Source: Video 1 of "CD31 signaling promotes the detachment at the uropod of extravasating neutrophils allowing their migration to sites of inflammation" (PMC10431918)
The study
The authors combine proteomics with live and fixed imaging of human and mouse neutrophils to ask what the immunoglobulin-like receptor CD31 does while these cells migrate, and how it relates to integrins, the receptors that hold cells to their substrate.

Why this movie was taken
Proteomics had suggested a link between CD31 and integrins, so both were followed in living cells. Neutrophils purified from human blood were stained in suspension with fluorescent antibodies to CD31 (clone MBC78.2-PE, shown red) and to CD11b, a β2-integrin chain (clone D12-APC, shown light blue), then placed on a fibronectin-coated surface. Two panels: CD31 on top, CD11b below, each over a grey image of the same field. Zeiss Axiovert 200M inverted microscope. Recordings lasted 10 min from the addition of cells; the part covered by this clip, the frame interval and the scale are not given. It is unclear whether a chemoattractant was added.

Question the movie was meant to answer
Where are CD31 and CD11b in a live neutrophil on fibronectin, and does their distribution change over time?

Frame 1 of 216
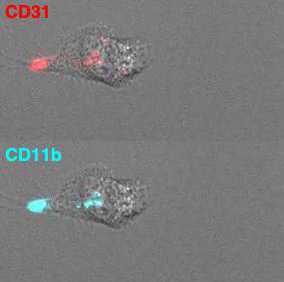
This is a human neutrophil crawling, or poised to crawl, on fibronectin. Such cells normally advance by actin polymerisation in a broad front, while myosin II contracts the rear and pulls in the tail, or uropod. CD11b pairs with CD18 to form Mac-1, a β2 integrin that grips the substrate and must be released or recycled for the cell to move on. CD31 is an adhesion and signalling receptor whose cytoplasmic ITIMs can recruit phosphatases such as SHP-2; the experiment asks whether it shares the integrin's distribution over time.

The cell is already polarised: a wide, granule-filled body tapers to a narrow tail with fine threads behind it, probably retraction fibres still attached to the fibronectin. Both receptors are most concentrated at the tail tip, and a second, clustered pool of each lies mid-body, behind the densest granules. CD31 also marks a few spots farther forward where CD11b is not evident. The mid-body pool is probably endocytic vesicles, though patches on the overlying membrane would look similar.

Because the antibodies were bound in suspension, they mainly follow receptors then at the surface, not CD11b later released from granules. Bivalent antibodies can also crosslink receptors and promote rearward capping, so the overlap alone does not show that CD31 and CD11b interact.

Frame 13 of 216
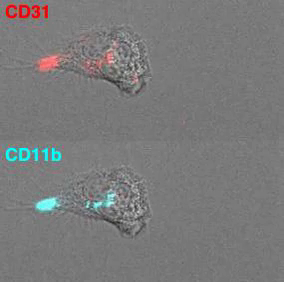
The neutrophil is now clearly crawling, and this stretch is mainly its retraction and flow phase. The tail comes forward while the leading edge gains almost no ground, so the cell shortens and the front widens sideways, with a rounded fold at one flank that is probably an actin-driven ruffle. Myosin II contraction at the rear probably drives this, pushing cytoplasm forward. The granules spread up to the front margin, and the mid-body CD31 and CD11b clusters advance at least as far as the tail tip.

Those clusters keep a similar arrangement in both channels as they move, and the forward CD31 spot travels too, still without evident CD11b. This suits vesicles carried in the cytoplasm better than receptors anchored to the fibronectin, though mobile surface patches remain possible. Partway through, a CD31 streak brightens along the neck from the cap to the mid-body pool, with little CD11b, and then fades; CD31 may be moving along the neck in membrane or vesicles, in a direction that cannot be read. The tail cap stays concentrated in both receptors and moves with the uropod. The threads behind it lengthen without visible label, so most tagged CD11b there is being dragged along rather than left on the substrate.

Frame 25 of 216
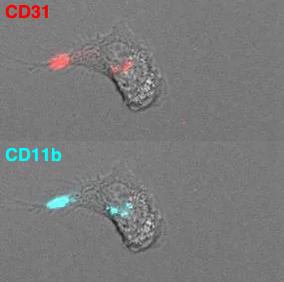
The neutrophil is now turning. The flank that carried the small fold becomes the main advancing lobe, and bright granules pour into it as the front moves forward again. Actin assembly has probably become dominant on that side, with cytoplasm flowing into the space it opens. The opposite flank thins into a granule-poor, spiky-edged sheet, probably old lamella losing out as the cell reorients. The tail stays in place as the rear but narrows and is drawn forward, so the body bends behind a smooth, concave side that is probably under actomyosin tension.

Both receptors remain capped on the uropod despite the new heading, so the rear identity outlasts the change in front. The mid-body CD31 and CD11b clusters move forward and regroup at the base of the new lobe, but do not enter its tip. The forward CD31 spot travelled into the lobe, then was lost from view, perhaps by dispersing or leaving focus. Fainter CD31 also extends along the tail's neck, where CD11b is sparse, so their overlap is incomplete.

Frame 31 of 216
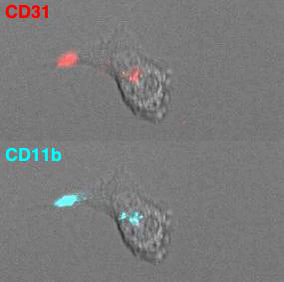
The neutrophil now commits to its new heading. The lobe pushes on, and the body straightens behind it into a compact wedge, while the uropod is drawn along more slowly on a narrow neck. Actin assembly at the lobe and myosin II contraction behind it are probably working together, as granules fill the lobe almost to its edge. That edge has turned knobbly, perhaps from small ruffles or blebs, although the focus has also shifted. The old lamella beside the neck remains a faint, granule-poor sheet that gains no ground.

CD31 and CD11b stay capped on the uropod as it moves, while their mid-body clusters travel with the turning body and still stop short of the front. This again favours pools carried by the cytoplasm. The clusters no longer match as closely: the rearmost CD31 patch has dimmed, while CD11b there remains distinct. CD31 in the neck has shrunk to a faint patch near the body. Sorting or redistribution could explain both losses, but so could defocus.

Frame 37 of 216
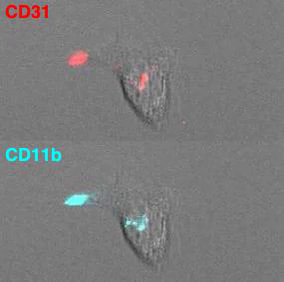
The neutrophil is now bringing its rear along while the new front gains little ground. The uropod and mid-body clusters move about equally far, and the lobe tip advances less, so this is again probably myosin-driven retraction and forward cytoplasmic flow outpacing actin-driven protrusion. The knobs at the front have gone, leaving a pointed wedge with a smooth, tense-looking flank beside the concave bend. Granules look streaked along the new axis, which would suit streaming, but focus or motion blur could also produce it. The granule-poor sheet still spans the side away from the tip.

CD31 and CD11b remain capped on the uropod, with little sign that either is left behind on the fibronectin. In the body, CD31 gathers into one short bar over the forward part of a broader CD11b patch. Its rear partner remains faint, so the mismatch persists, favouring redistribution or sorting over brief defocus, although PE bleaching could contribute. Faint CD11b ahead of the cap in the neck has no clear CD31 match.

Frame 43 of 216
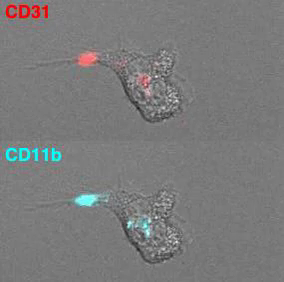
The neutrophil is now opening its front on two sides. The pointed tip rounds off without gaining ground and bulges laterally, while a second granule-filled lobe stands out across a cleft, where the granule-poor sheet had been. Two actin-driven protrusions are probably competing to lead, though defocus may have hidden part of the second lobe earlier. The granule streaks vanish as focus returns, so they were more likely blur than streaming.

The uropod advances while the mid-body clusters barely move, shortening the neck, as expected if rear contraction continues. CD31 and CD11b stay capped there; the retraction fibres behind carry no visible label.

In the body, both receptors share a forward-pointing extension between smooth, rounded areas that are probably nuclear lobes. That would suit endosomes near the centrosome, but surface patches are not excluded. A rearward CD11b spot still lacks clear CD31, while faint CD31 at the neck and the second lobe's base lacks CD11b, so defocus alone does not explain their mismatch.

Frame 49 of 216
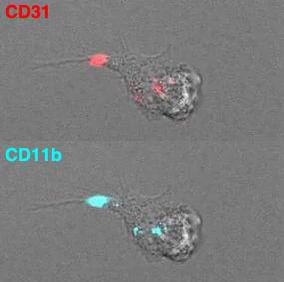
The neutrophil has resolved its split front into a single leading lobe. The cleft is gone, and a broad, rounded front advances between the two former headings, farther than the uropod does. Actin assembly has probably consolidated there, though merging of the lobes and withdrawal of one cannot be told apart. The bright, folded rim suggests a thick, ruffling front, partly out of focus. Where the second lobe stood, a thin, concave edge and fine threads remain, probably membrane retracting between fibronectin attachments; the former tip is now a faint, granule-poor margin.

CD31 and CD11b stay capped on the uropod, and neither visibly labels the new threads. Their mid-body pool moves with the body and becomes compact in both channels, losing the forward extension; with the nuclear outlines no longer clear, the centrosomal reading gains no support. Faint CD31 reappears along the rear flank near the CD11b spot without matching it exactly, so bleaching alone cannot explain its earlier dimming. A forward CD31 spot still lacks CD11b, and CD11b in the neck lacks CD31.

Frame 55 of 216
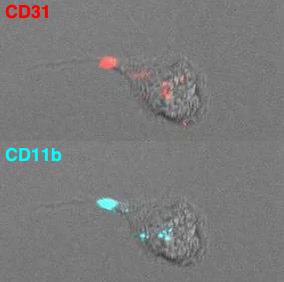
The neutrophil is now pulling its rear in while its front flattens and spreads sideways. The uropod and body clusters advance together, but the granule-filled front gains little. The folded rim gives way to a broad edge with two corners and a faint, thin margin ahead, probably a ruffle settling into an actin-rich lamella, although defocus contributes. The concave edge and threads on the flank are no longer seen, which suits membrane being resorbed.

CD31 and CD11b remain capped on the uropod, and the trailing fibre lengthens without visible label, so tagged receptor still travels with the tail. Elsewhere they diverge: a diffuse CD31 patch appears where the neck joins the body, while CD11b lies nearer the cap. The mid-body pools still overlap, as a CD31 bar and several CD11b spots, suggesting rearrangement within a shared region. A small CD31 spot without CD11b sits at one front corner. A faint speck with the same label has lain at almost exactly this place on the fibronectin since the first frame, well away from the cell, so the front has run into it; this is not receptor delivered forward. It now looks brighter, perhaps because the cell's own CD31 adds to it.

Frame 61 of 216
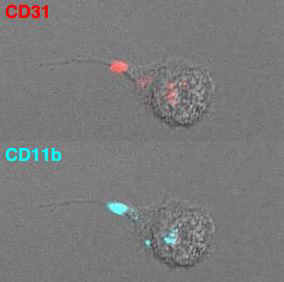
The neutrophil is gathering itself into a rounded body, with its rear and front advancing by similar amounts. The body clusters move slightly less than the uropod, and the neck shortens. Rear myosin II contraction probably continues, pressing granules into the former thin margin and smoothing away its two corners; reduced tension across the front, or a focus change, could add to the rounding. A faint granule-poor border remains on the side toward the earlier front corner.

CD31 and CD11b stay capped on the uropod, with no visible label on the trailing fibre. CD11b now extends farther from the cap into the neck, but ends near the compacting CD31 patch at the body junction, so the two are adjacent rather than matched. The mid-body pools still partly overlap, with CD31 extending farther sideways. The CD31 speck that had stayed fixed on the fibronectin is no longer seen now that the cell covers its place. The cell has probably picked it up and carried it off or dispersed it, although being hidden under the cell is possible.

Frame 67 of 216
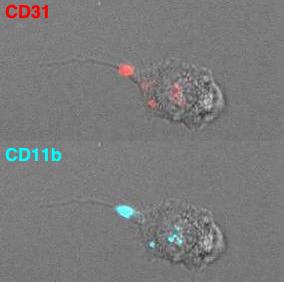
The neutrophil has switched back to protrusion: its rounded front pushes out a thick, folded rim with small points along one flank, gaining slightly more ground than the uropod. Renewed actin assembly is probably raising ruffles there. The uropod still follows, so rear contraction probably continues alongside it, while the unlabelled trailing fibre lengthens.

CD31 and CD11b stay capped on the uropod. CD31 now forms a distinct spot at the rear flank, matching the CD11b spot that lacked it one interval ago. Bleaching cannot explain this gain, and CD11b was visible there throughout, so arrival of CD31, perhaps in a vesicle, is more likely than a simple focus shift. The earlier mismatch was therefore not permanent segregation. Elsewhere it persists: CD31 remains at the neck junction without matching CD11b.

The mid-body pools still overlap, as a CD31 bar and separate CD11b spots, between smooth areas resembling nuclear lobes. That again fits endosomes near the centrosome, though surface patches remain possible.

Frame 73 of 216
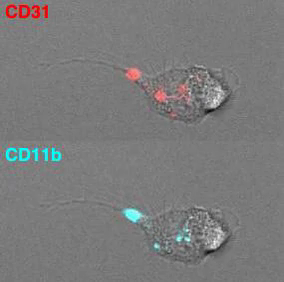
The neutrophil narrows while extending a thin sheet ahead of its granule-rich front, probably as actin spreads a new lamella from the ruffling rim. The granules pack into a steep wedge behind this faint margin. The uropod keeps pace with the wedge, suggesting continued rear contraction, and fine unlabelled threads appear where one flank has drawn in, probably as retraction fibres.

CD31 and CD11b stay capped on the uropod, but CD31 rearranges strikingly inside the outline. A large, bright CD31 patch now lies inward of the rear-flank CD11b spot, joined by a thin strand to the mid-body pool. CD11b has no matching patch or strand. A tubular endosome sorting CD31 from CD11b would fit, although a membrane fold is possible. The patch may come from the earlier flank spot, the neck-junction pool, or both. The flank match was therefore brief, weakening the case for CD31 joining that CD11b compartment. The mid-body pools still partly overlap.

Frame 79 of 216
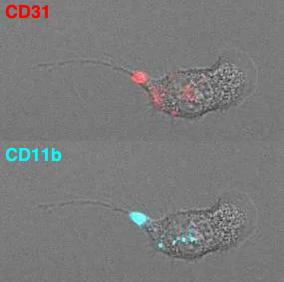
The neutrophil is now spreading forward fast. Its thin lamella advances well beyond the previous margin, the granules spread into a broad area behind it, and the tall folded rim is gone. Actin assembly has probably turned the ruffling front into a flat sheet on fibronectin, although a focus change may have removed some of the rim's contrast. The uropod follows more slowly, so the cell lengthens, and one flank is drawn straight up to a small point, probably membrane still held by an attachment.

CD31 and CD11b stay capped on the uropod, with no visible label on the trailing fibre. The large CD31 patch and its strand are gone, replaced by a dimmer band along the rear flank that lags as the body advances. The patch may have dispersed onto rear membrane or into smaller vesicles, so the strand was short-lived, whether tubule or fold. The CD11b flank spot meets the band's forward end. In mid-body, CD11b spreads into a row of distinct spots that only partly overlap the compact CD31 pool.

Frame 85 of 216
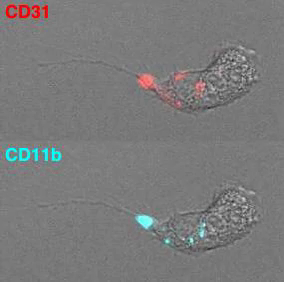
The neutrophil turns toward the flank that held the small point, as its granule-filled body moves into space the thin lamella had opened. The lamella's outer margin is no longer visible and the front gains little ground ahead, but a blunt lobe with small bright folds swells to that side. Actin assembly has probably shifted there, raising ruffles. The inner flank is drawn straight and the outer one bows smoothly, which suits cortical tension. The uropod follows, so rear contraction probably continues.

CD31 and CD11b stay capped on the uropod, and the trailing fibre carries no visible label. A distinct CD31 patch, only a faint trace before, now lies against the inner flank without CD11b, while the opposite CD31 band thins toward a spot ahead of the CD11b spot. CD31 may be redistributing around the rear body, in vesicles or membrane folds. In mid-body, CD11b regroups into a short bar largely matching the compact CD31 pool, though one CD11b spot remains behind it. Their overlap there therefore loosens and returns as the cell reshapes.

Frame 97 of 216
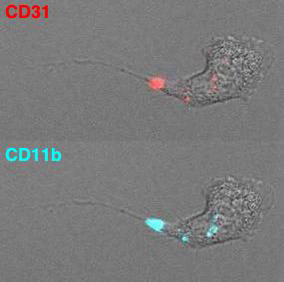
The neutrophil now broadens its front in two directions, toward the new heading and along the old one. The lobe swells to the inner side, and a thin, granule-poor lamella reappears ahead of the granules, so actin assembly is probably spreading across the whole front rather than completing the turn. The inner flank folds into a sharp concave bend, while the uropod and mid-body pool keep coming forward, consistent with continued rear contraction.

CD31 and CD11b stay capped on the uropod, and the trailing fibre remains unlabelled. The inner-flank CD31 patch disperses first into scattered spots at the neck base; the opposite band then shrinks to a spot that closely meets the CD11b flank spot again. Their association there is therefore intermittent, perhaps vesicles passing or docking. In mid-body, the lone CD11b spot appears to rejoin its bar, which still overlaps a now dimmer CD31 column. Faint CD31 farther forward lacks CD11b. Dispersal, defocus or PE bleaching could explain the dimming.

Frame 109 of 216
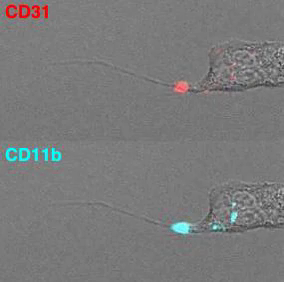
The neutrophil has abandoned the side turn and runs along its earlier heading. Granules stream forward and the body lengthens until its front leaves the field, so protrusion can no longer be judged. The former side lobe first loses prominence, then remains as a granule-poor shoulder beside the neck. The uropod follows at least as fast as the mid-body pool, consistent with continued myosin II contraction. The unlabelled trailing fibre smooths, and its visible end lies slightly closer, so a short part of it has probably come free.

CD31 and CD11b stay capped on the uropod. CD31 briefly brightens on the shoulder's margin without CD11b, then fades to a diffuse trace, perhaps on membrane being withdrawn. At the rear flank, CD31 still meets the CD11b spot at first, but then dims and lags behind it. In mid-body, both form two-part columns that line up just behind rounded outlines resembling nuclear lobes, but CD31 is now faint while CD11b is not; loss of CD31 from this pool, PE bleaching or a focus change could each explain that. In zebrafish leukocytes moving to a wound, the centrosome shifts between the front and the back of the nucleus (PMC4197085), so this position is compatible with centrosomal endosomes without favouring them.

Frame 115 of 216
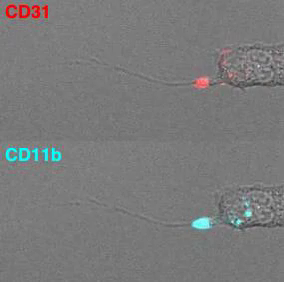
The neutrophil is hauling in its rear: the uropod travels farther than the mid-body pool or the back of the body, so the neck shortens and thins. The old shoulder folds into a compact, rounded rear, probably as myosin II contraction and cortical tension draw in surplus membrane. A small spike on the opposite flank may be a remaining attachment. The trailing fibre extends without visible label as the uropod pulls away.

CD31 and CD11b stay capped on the uropod. CD31 reappears as an arc along the rounded rear margin, where CD11b is largely absent, so its earlier fading was not lasting loss. The arc's fit to the edge suggests plasma membrane or vesicles just beneath it. The mid-body CD31 column dims while CD11b remains as distinct spots behind the nucleus-like outlines, so their close match has loosened through redistribution or, possibly, defocus. At the flank, the bright CD11b spot moves forward into the body; CD31 lies just behind it, near fainter CD11b.

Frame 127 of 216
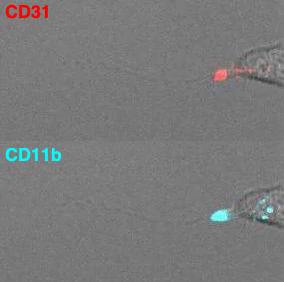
The neutrophil streamlines its rear, which tapers from a blunt, rounded end into a smooth cone aligned with the uropod. Its flank spike disappears, probably an attachment letting go as myosin II contraction and cortical tension draw in the sides. The uropod catches up slightly at first, then the body pulls ahead, so over the interval both advance about equally and the tail swings sideways. The unlabelled trailing fibre becomes almost invisible; it may have detached and lifted, but the cell outline also changes contrast, so defocus is likely to contribute.

CD31 and CD11b stay capped on the uropod. The CD31 arc collapses early into an axial streak, which then spans the neck toward the cap without matching CD11b. Rear membrane carrying CD31 may be gathered into the narrowing neck, perhaps feeding the cap, although a tubular endosome could look similar. In mid-body, CD31 remains faint, while the bright CD11b spots travel forward with the body and draw closer together.

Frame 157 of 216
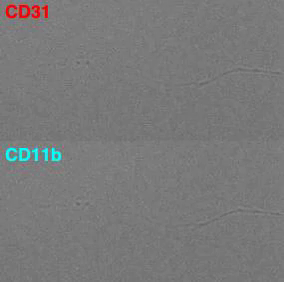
The neutrophil crawls out of view, rear last: the body leaves first and the uropod follows. From the start of this interval the uropod moves about twice as fast as just before, while its gap to the body changes little, so body and tail travel together, as expected if protrusion and myosin II-driven rear contraction are well coupled, although the front is out of sight.

CD31 and CD11b stay capped on the uropod until it exits. The CD31 streak in the neck is lost early, while CD11b spots are still distinct in the body. The streak may have joined the cap or dispersed, but no clear gain in the cap shows which.

The retraction fibre returns to view, but only in part. The stretch nearest the tail retraces the uropod's curved path and stays after the cell has gone, so it is probably held to the fibronectin at several points. The older rear stretch, more than half of the earlier visible length, does not come back although the substrate debris beside it is sharp again. That stretch has probably let go and recoiled or been drawn in, while the release itself was hidden by defocus. What remains carries no visible label, which further suggests that most tagged receptor leaves with the cell.

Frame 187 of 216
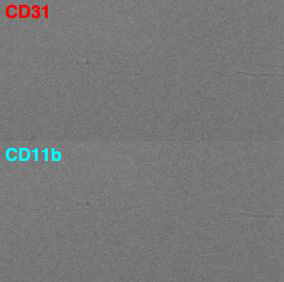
The departed neutrophil's retraction fibre keeps shortening from its rear and straightens, probably because more of its attachments to the fibronectin give way while the cell, now out of view, still pulls on it. The rear end first withdraws while the small debris on the substrate stays visible, so this is not simply defocus. Fibre and debris then disappear together for a moment, which is defocus. When the debris returns, the oblique rear segment is at most a faint trace. The part beyond the former bend remains, lying straighter and slightly shifted sideways, and its clearest rear end now lies near that bend.

The fibre was therefore probably held at a few points, perhaps one at the bend, rather than continuously. Incomplete refocusing could still exaggerate the shortening, and passive recoil or breakage could replace active pulling.

Neither CD31 nor CD11b is visible on the fibre or the vacated fibronectin, so no tagged receptor deposit is detectable along the path.

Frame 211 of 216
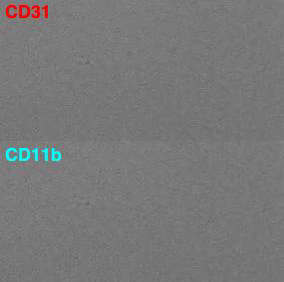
Most of what remained of the neutrophil's retraction fibre is lost, but a short, faint stretch near its former bend is still there at the end. The fibre first fades, then returns faintly along much the same line, with no clear further shortening. It then vanishes together with the substrate debris, so that moment is defocus. When the debris reappears, the bend stretch reappears with it, while the part leading toward the departed cell does not. The fibre has probably broken or lifted on the cell's side of an anchor at the bend, leaving a piece held on the fibronectin; release of the whole fibre at its anchors fits less well. The step is hidden by the focus loss, so a gradual slide and a sudden snap cannot be told apart, and the missing part could also be too thin or too high to see with focus only partly restored.

Neither CD31 nor CD11b becomes visible on the vacated fibronectin or on the remnant. With the cell gone, this says nothing new about their distribution within it, but still fits most tagged receptor having left with the cell.

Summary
A crawling neutrophil advances by actin-driven protrusion in front, while myosin II contraction probably pulls in the rear. Times are frame numbers, as no interval is given; each image is held for six frames, so the clip has 36 distinct time points and brief events rest on one or two of them. This cell is polarised from frame 1 and alternates between extending its front and retracting its tail. It turns from frame 25, forms two competing lobes at 43, resolves them by 49, and spreads a thin lamella at 73–79. It starts another turn at 85, abandons it by 109 as its front leaves the field, and is gone by 157. Its uropod remains the rear throughout, so rear identity outlasts changes at the front.

CD31 and CD11b stay concentrated in the uropod until it exits. A second pool of both travels mid-body, rearranging continually, while CD31 also forms transient patches without CD11b. The retraction fibre carries no visible label. Its rear half is lost by 145, while the cell is still leaving; more goes by 187, and only a faint piece near its bend remains at 211. Defocus hides the moments of the first and last losses.

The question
The movie answers this partly. Tagged CD31 and CD11b are both mainly in the uropod, with a smaller shared mid-body pool and little at the leading edge (frames 1, 43, 73, 109). The uropod location is stable. Elsewhere the distribution changes. The mid-body pools match best at 1–19 and poorly at 73–85; at 109 they line up again, but CD31 there has become faint, with roughly a tenth of its displayed starting signal, while CD11b keeps about two thirds. CD31 forms separate patches at 73, 85 and 115. The CD31 cap also shrinks more than the CD11b cap and looks rounder by 73. Redistribution, PE bleaching, focus and the saturated display could each contribute.

This is one already polarised cell, so how the caps formed is unseen. Antibody crosslinking may promote them, and co-localisation does not prove interaction.

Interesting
1. CD31 forms a large patch joined by a strand to the mid-body pool at frame 73, without matching CD11b, and both are gone by 79. This could be tubular endosomal sorting; a membrane fold is possible. Confidence is low to moderate. Fast confocal imaging with Rab markers and monovalent Fab labels, plus acid stripping of surface antibody, would test it.

2. A faint CD31-channel speck stays fixed on the fibronectin through frames 1–49, is overrun by the cell's front at 55, and never reappears there, even after the cell leaves. The cell has probably picked it up, so some CD31 label inside it may be acquired debris or antibody. Confidence is moderate that it was removed, low for what it was. Labelled beads or isotype-PE aggregates on the substrate would test uptake.

3. The unlabelled retraction fibre is lost in steps: its rear half by 145, the next stretch between 163 and 187, and its cell-side part by 211, leaving a piece near the bend. A few anchors, one near the bend, would fit. Other adhesion receptors may form them, or tagged CD11b may be too sparse to see. Confidence is moderate for the stepwise loss, low for the cause. TIRF imaging with β1- and β2-integrin Fabs, and stable focus, would test this.

